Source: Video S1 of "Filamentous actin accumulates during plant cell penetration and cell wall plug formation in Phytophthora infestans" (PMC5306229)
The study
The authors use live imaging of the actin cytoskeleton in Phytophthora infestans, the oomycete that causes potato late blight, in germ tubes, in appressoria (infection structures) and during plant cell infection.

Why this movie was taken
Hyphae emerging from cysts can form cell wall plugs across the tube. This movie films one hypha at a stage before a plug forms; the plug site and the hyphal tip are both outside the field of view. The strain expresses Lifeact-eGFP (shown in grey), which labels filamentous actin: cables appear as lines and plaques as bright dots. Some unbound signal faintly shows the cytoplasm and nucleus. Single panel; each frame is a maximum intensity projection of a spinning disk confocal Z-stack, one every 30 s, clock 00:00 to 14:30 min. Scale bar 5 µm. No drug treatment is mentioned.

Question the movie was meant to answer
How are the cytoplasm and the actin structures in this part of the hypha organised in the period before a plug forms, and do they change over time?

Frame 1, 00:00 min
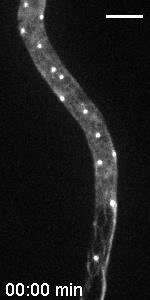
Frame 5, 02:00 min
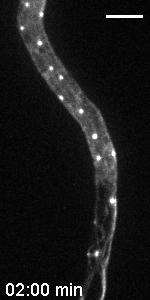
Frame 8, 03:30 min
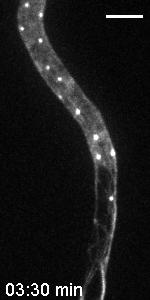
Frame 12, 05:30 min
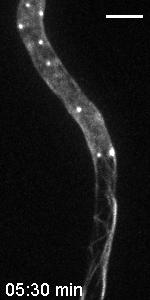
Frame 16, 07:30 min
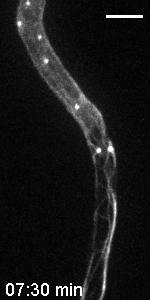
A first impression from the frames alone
The retreating cytoplasm edge stalls each time it meets plaques (possible pinning). Seen: the edge moves slowly while level with the first plaque (frames 1-3), then faster. It nearly stops at the plaque pair (about frames 9-14), with the thinning that restarts retreat opening just tipward of the pair. At the next plaque it clears the plaque-free wall while cytoplasm clings on the plaque side (frames 21-25). My notes treated the pause and the lopsidedness as separate events. Inference: plaques may be adhesion points where cortex, membrane or tonoplast detach late, giving stick-slip retreat. Against this, there are only three encounters, and plaques that vanished early could not test it.

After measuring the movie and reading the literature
Retreating cytoplasm pauses at actin dots, sometimes
In one potato-blight hypha the rear edge of the retreating cytoplasm nearly stopped at one of three actin-dot sites and lagged on one side at another, but not at the first, so it is undecided whether the dots hold the edge back.

The decisive tests are missing or unfavourable. Against shifted plaque positions the slowing near plaques is not significant (p=0.10 median, 0.47 mean). The only other movie with a retracting edge shows plaque and edge moving together without a pause. Markers, ablation and more hyphae are not available here.

Before a germling of Phytophthora infestans builds a wall plug, its cytoplasm withdraws toward the tip. The first reader saw the rear edge stall at each of three actin plaque sites and suggested pinning. I straightened the hypha, filtered out cables and dots, and followed the edge. A whole-edge stall is present at one of three sites, a one-sided lag at one, and nothing distinct at one.

The clear stall is at a pair of plaques on opposite walls: 0.41 µm/min for three minutes (frames 9-15), against 1.78 before and 2.43 after. Retreat restarts by a dark cavity opening on the tip side of the pair, while cytoplasm remains as a collar around both plaques. At the third site the left half moves 0.41 µm/min while the right half moves 1.26, and the left half then jumps about 3.5 µm. But the edge as a whole does not stall there, the left half is already still about 2 µm short of the plaque, the timing of the jump depends on threshold, and cables there may pass for cytoplasm. At the first site the speed, 0.95 µm/min, equals that of a plaque-free stretch shortly afterwards. The right half also pauses at frames 27-28 with no plaque close ahead.

Plaques are so common that about half of all frame steps have one within 1 µm, so coincidence is easy. A stick-slip process would give both pauses and jumps near plaques, which makes the mean a poor test, but that argument came after seeing the data. The pair lies where the path bends most. Most plaques drift tipward, so firm wall anchoring is not shown. Part of the edge series was composed by hand.

The paper describes retraction, plaque migration and plaque loss, but no pauses and no plaque-edge relation (Figs 3 and 4). A later study of the same line calls plaque function elusive. The adhesion idea in oomycetes is, from memory, older.

Seen: one measured stall, one sided lag, and retreat partly by cavity opening, in one hypha. Untested: any cause. Delay by plaques or their cables is about 30% likely; specific adhesion about 10%.

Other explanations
1. Chance coincidence of irregular, vacuole-driven retreat with common plaques (about 40%). For: about half of all frame steps have a plaque within 1 µm; shift test null; 1 of 3 sites shows no slowing; plaque-free slow steps exist. Against: the slowest sustained phase is at the pair, and the third site is one-sided.

2. Tube geometry (about 15%). For: centreline curvature along the path peaks (about 0.06 per µm) at s=160-180 px, at the pair. Against: curvature is low (about 0.015) at the third site. Tube width was not measured, because the strip clipped it.

3. Cables rather than plaques hold cytoplasm (about 10%; overlaps the main reading). For: thick cables converge on the retained plaques and line the lagging wall. Against: the pause at the pair starts before most of the cables there are visible.

4. A nucleus or large organelle lodged at the edge (about 5%). For: hazy bright cytoplasm near the edge in frames 8-14. Against: no defined nucleus seen; no marker.

5. Edge-tracing artefact. Unlikely for site 2 (plain stall in raw frames, several thresholds); possible for the left half at site 3 and the right side at site 1.

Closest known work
NEAREST OPENED: PMC5306229 (source): same movie, retraction and plaque behaviour. Left as new: only the edge-speed trace of one hypha, with a stall at 1 of 3 plaque sites and a one-sided lag at 1 of 3.

PMC9187236 (opened at plaque and adhesion passages): same Lifeact line; calls plaque function and structure elusive; ablation of plaques and of plaque-free regions both give transient asters. It finds no F-actin rise at substrate-adhesion sites, which is a different adhesion (hypha to substrate). No retraction in the passages read.

PMC3098242 (opened at retraction passages): U. maydis cytoplasm stays in the tip compartment and leaves empty, septated sections; similar retraction, no oomycete plaques, no edge pauses in the passages read.

PMC7284614 and PMC5853952 (search results only): plant plasmolysis with Hechtian strands tying membrane to wall; similar idea of local attachment, different process.

From memory, not opened, a lead only: 1990s work on Saprolegnia (Heath and colleagues) proposed cytoplasm-wall adhesion involving actin in oomycetes; searches 37 and 39 did not return it. If so, the adhesion idea is not new.

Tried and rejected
Simple width-percentile edge tracing: failed on the right wall and after frame 15, because cables and retained collars count as cytoplasm; replaced by the opening filter. Edge series for the statistics were composed by hand from the traces of checks, with failed frames filled by hand: a weakness. Tube width: failed, strip too narrow. Shifted-plaque test: not significant overall. Plaque drift: most plaques, near and far, drift tipward at about 0.1-0.26 µm/min, a few near zero in some intervals; tube drift was not separated. Repeat in the plug movie: edge and plaque move together, no stall.

